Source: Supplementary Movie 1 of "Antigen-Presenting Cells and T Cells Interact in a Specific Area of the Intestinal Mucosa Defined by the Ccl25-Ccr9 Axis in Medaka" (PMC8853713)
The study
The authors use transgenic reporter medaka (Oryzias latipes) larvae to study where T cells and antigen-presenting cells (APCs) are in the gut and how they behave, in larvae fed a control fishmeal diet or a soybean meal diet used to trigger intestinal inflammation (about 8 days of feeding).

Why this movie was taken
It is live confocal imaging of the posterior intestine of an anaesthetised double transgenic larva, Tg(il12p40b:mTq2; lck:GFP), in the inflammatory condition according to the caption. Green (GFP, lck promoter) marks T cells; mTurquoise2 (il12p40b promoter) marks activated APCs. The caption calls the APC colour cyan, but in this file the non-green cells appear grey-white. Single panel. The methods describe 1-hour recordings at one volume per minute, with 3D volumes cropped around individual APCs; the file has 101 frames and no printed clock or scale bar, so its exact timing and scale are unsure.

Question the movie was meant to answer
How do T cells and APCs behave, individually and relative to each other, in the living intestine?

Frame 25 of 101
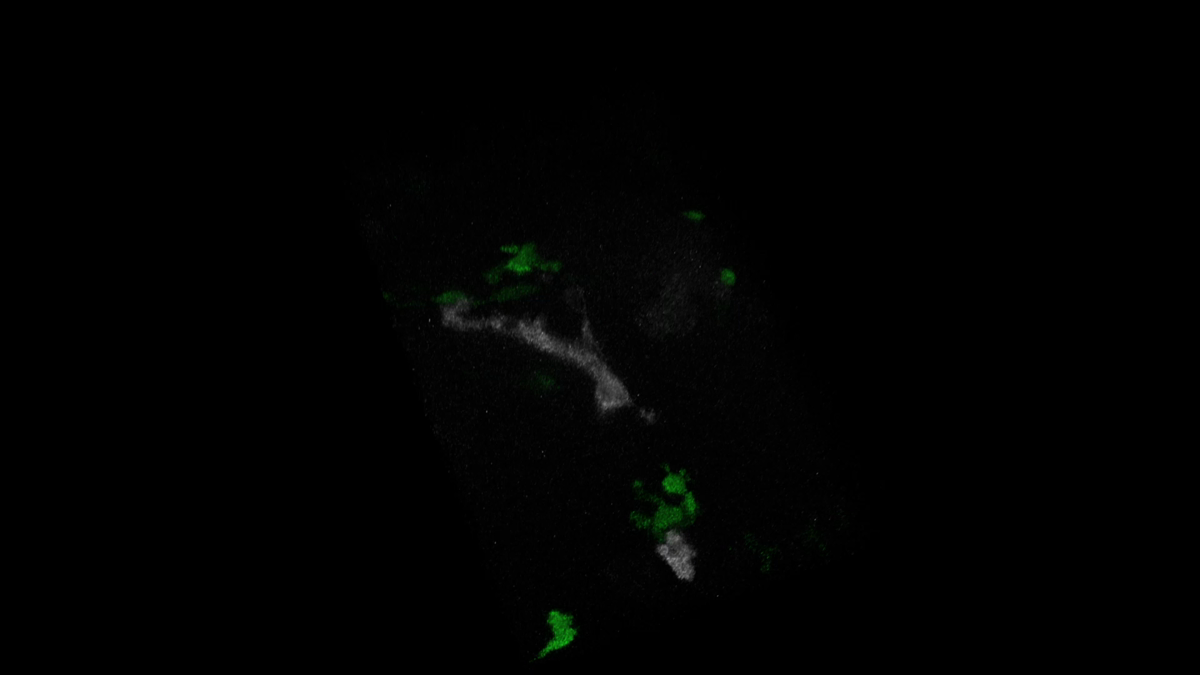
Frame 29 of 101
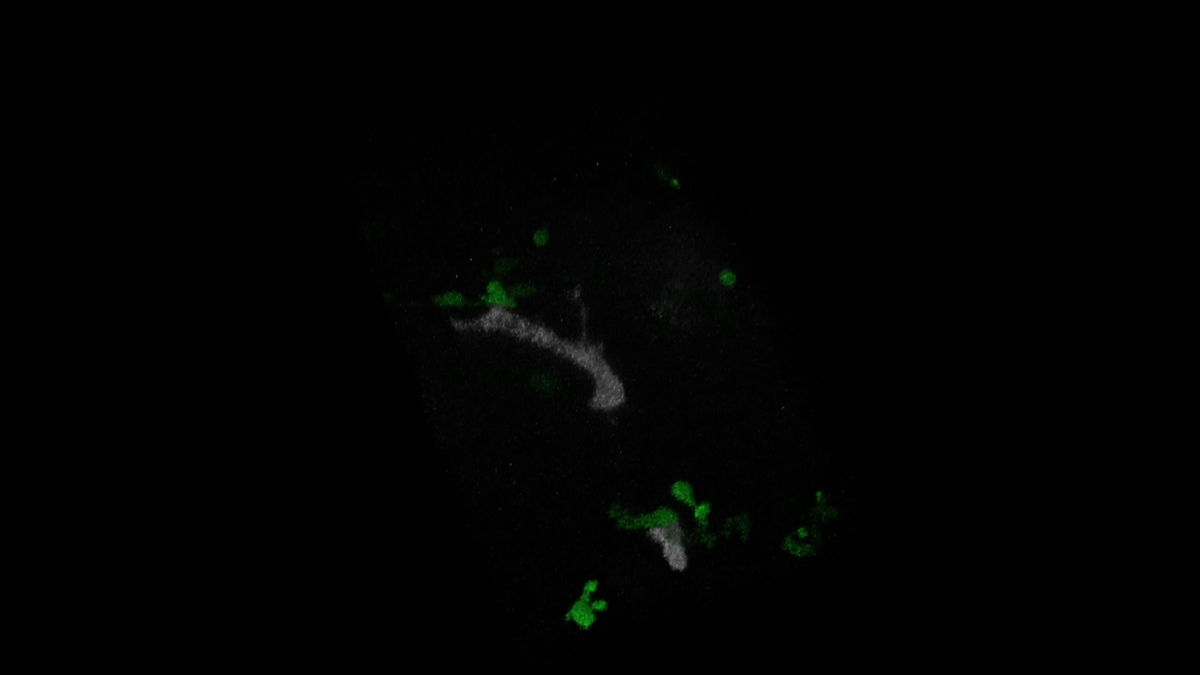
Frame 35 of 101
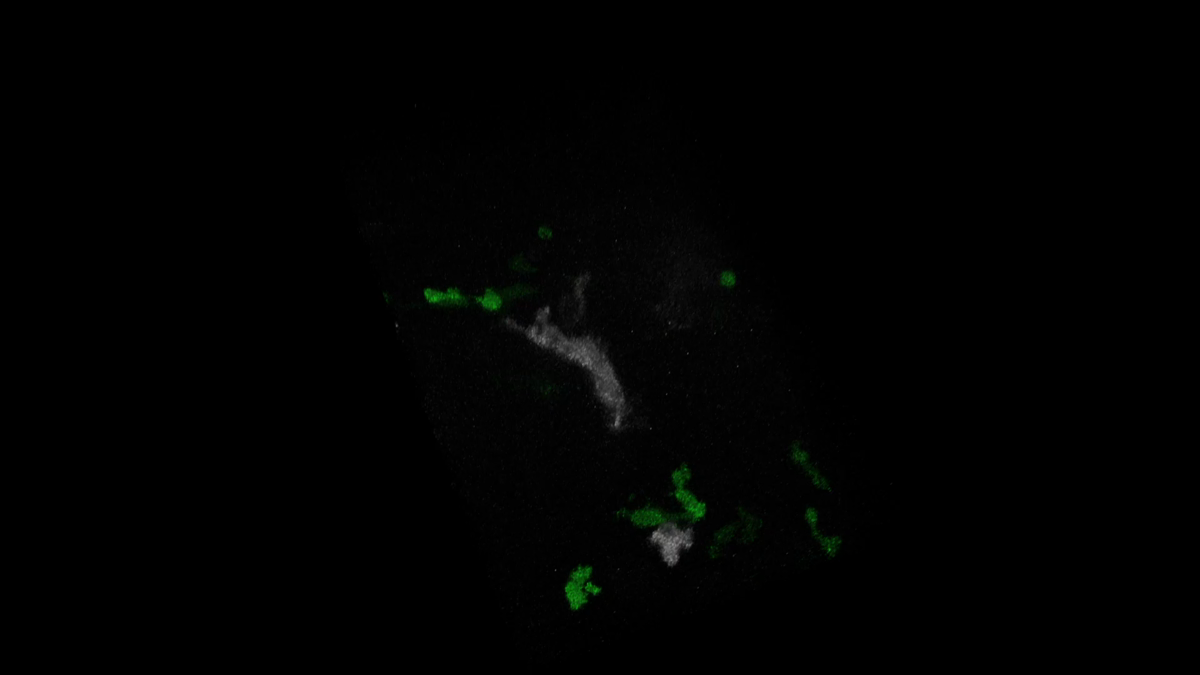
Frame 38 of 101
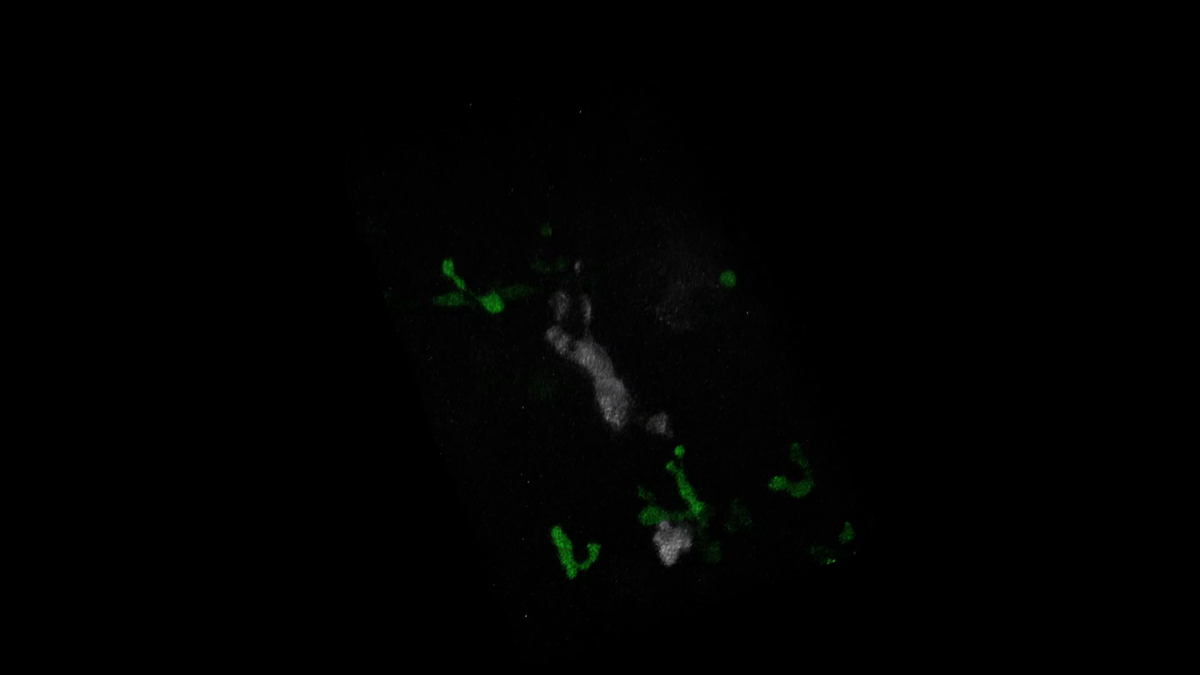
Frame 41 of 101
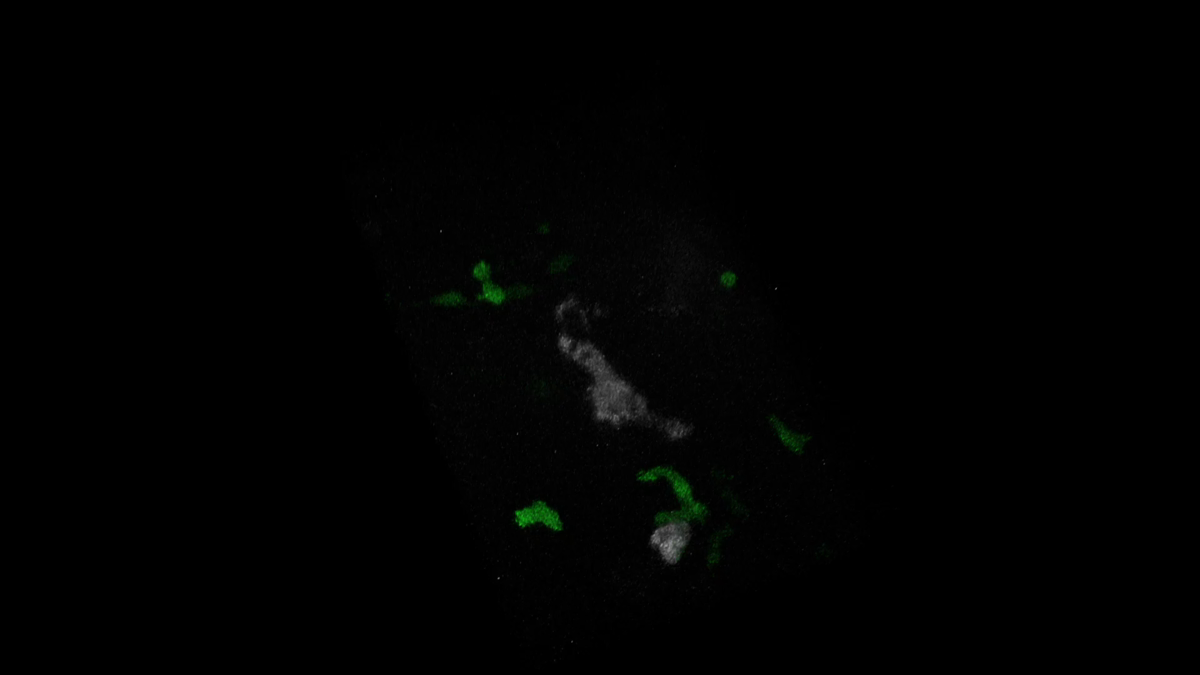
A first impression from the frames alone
Long association whose contact site moves from front to flank. Seen: the broad T cell stays against the stalled reporter cell for most of about 80 frames, separates by a narrow gap at 60-62, returns, then slides along the flank while a dim T cell joins from 68. The reporter cell looks crescent-shaped around the overlap late on. Other motile T cells near the anchored APC leave within a few frames. Established: T cells can signal through mobile contacts as well as fixed synapses. Inference: this may be a kinapse-like contact in inflamed fish gut, possibly handed from one T cell to two. Crowding or stacking in depth remains possible.

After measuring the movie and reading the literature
Long T cell contact shifts around APC
In one cell group in one inflamed fish gut, an antigen-presenting cell crawls up to a spot where a T cell already sits, and T cells then touch or overlap it in 80 of 83 frames, with one three-frame break and a move from its front to its side; the authors already show this pair as their example of a long interaction.

What cannot be tested comes first. There is one event in one movie, only a projection, no control-diet movie and no signalling marker. So membrane contact is inferred and kinapse is untested.

What is seen matches the first reader closely. A compact il12p40b cell enters by frame 8 and meets green cells at frame 19. Green then touches or overlaps it in 80 of 83 frames: 19-59, a 3-5 pixel break at 60-62, and 63-101. The break appears at 8 of 8 threshold pairs, but the four strictest also split the first run. On re-contact the bearing swings from about 80 to about 25 degrees in six frames, front to right flank, and stays there. Drift is too small to explain this.

Three corrections follow. First, the APC came to a spot that was already green in at least 80% of frames 1-18. Its step falls from 5.6 to 1.3 pixels per frame at frame 22, rises to 3.0 at 26-29, then settles near 1. Second, after about frame 69 the broad and dim green cells merge, so neither one T cell for 80 frames nor a hand-over is shown. Third, the crescent is not a change of outline. Grey under the green is 0.60 of expectation; the other APC dims in only 6 of 12 overlap frames, so I no longer put it down to display. Nucleus position, indentation and occlusion stay open.

Is the dwell special? On the other APC, 11 of 12 contact runs last five frames or less. Sliding the APC's own mask over APC-free ground, 43 of 928 sites away from sessile green cells reach 39 frames, but 64% of 85 sites beside such cells do. A parked T cell would thus give the first phase for free. The second phase fits that less well: the old T-cell site empties (fill about 0.45 to 0.09) while green stays on the APC, though the T cell also dims.

The paper already reports the core. Figure 3H is made from this movie, its white arrow marks this pair as the long interaction, and 3I and J plot durations counted in 3D. Its stills even show green above and later beside the APC. No text mentions the shift, break or direction of approach. Extended dynamic T cell-phagocyte contacts are known in zebrafish, and durable motile contacts in vitro, where the authors warn that tissue imaging cannot tell synapse from kinapse.

Verdict: a real, already published long association whose contact site moves, uncommented, in one case. Cause and function are unknown.

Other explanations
1) Shared niche or crowding, about 25%. For: site green for 18 frames before the APC; among 85 APC-free shifted sites beside three near-stationary green patches 64% reach a 39-frame run. Against: away from those patches 43 of 928 sites do (4.6%), median longest run 3 frames, 67% of 1883 runs last 5 or less; and the T cell's old site empties after frame 63 with green still on the APC. The niche explains the first phase better than the second.
2) Stacking in depth without membrane contact, about 12%. For: projection, and the second phase is overlap, not abutment. Against: the authors' 3D count and arrow.
3) Relay: the second run is a different T cell, or two. About 30%, compatible with the best explanation. For: cells merge after about 69, and a dim cell hovers nearby. Against: the re-approach at 60-68 is seen frame by frame.
4) Threshold or drift artefact, under 5% for the break and shift: the break is at 8 of 8 threshold pairs; drift of a static cell is about 8 px over the movie.
For the crescent: nucleus facing the T cell, true indentation and display occlusion all remain open.

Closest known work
Nearest: PMC8853713 (source, opened): same pair, movie and long contact. Left over: the contact-site shift, the break and the direction of approach, each n = 1.
PMC5073357 (opened at passages): live imaging of CD4/lck zebrafish; phagocytes make dynamic, extended contacts and tethers with T cells over many minutes. Differs: perithymic, not inflamed gut; no front-to-flank shift in the passages read.
PMC5775504 (opened at passages): T cells keep durable interactions with a stimulatory spot while moving (kinapse) for hours, in vitro. Same idea; it states that in situ 3D imaging cannot tell synapse from kinapse.
PMC6743022 (opened at passages): kinapse- and synapse-like T cell motility in mouse lymph node after virus.
PMC3063765 (opened at passages): T cells at mouse spleen Listeria foci slow partly without antigen, which supports the niche rival.
PMC4629691 (word search gave no match; abstract seen only): review of T cell motility and dendritic-cell contacts.

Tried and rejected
Crescent as a change of outline: not seen. Crescent as pure display occlusion, which my first draft favoured: tested on the other APC and not consistently supported (dimming in 6 of 12 frames), so left open.
APC stalls once on touching: narrowed; it slows at 22-25, moves again at 26-29, then settles.
Pure sessile-T-cell explanation: weakened by the old site emptying after 63. Caveat: the T cell also dims (47 to 19) and green excess is reduced where it overlaps grey.
Drift: rejected.
Shifted-mask null: counting all 1055 sites, 9.5% reach 39 frames and 3.1% match the total contact fraction. The sites are not independent and the sessile patches number three, so no p value is claimed.
Bleaching: APC mean falls from about 67 to 46, green percentiles are flat; dimming of the contact T cell is unresolved.
Watershed tracking after frame 69: unreliable, not used for identity. The static-cell box in a check was misplaced; redone in a check.

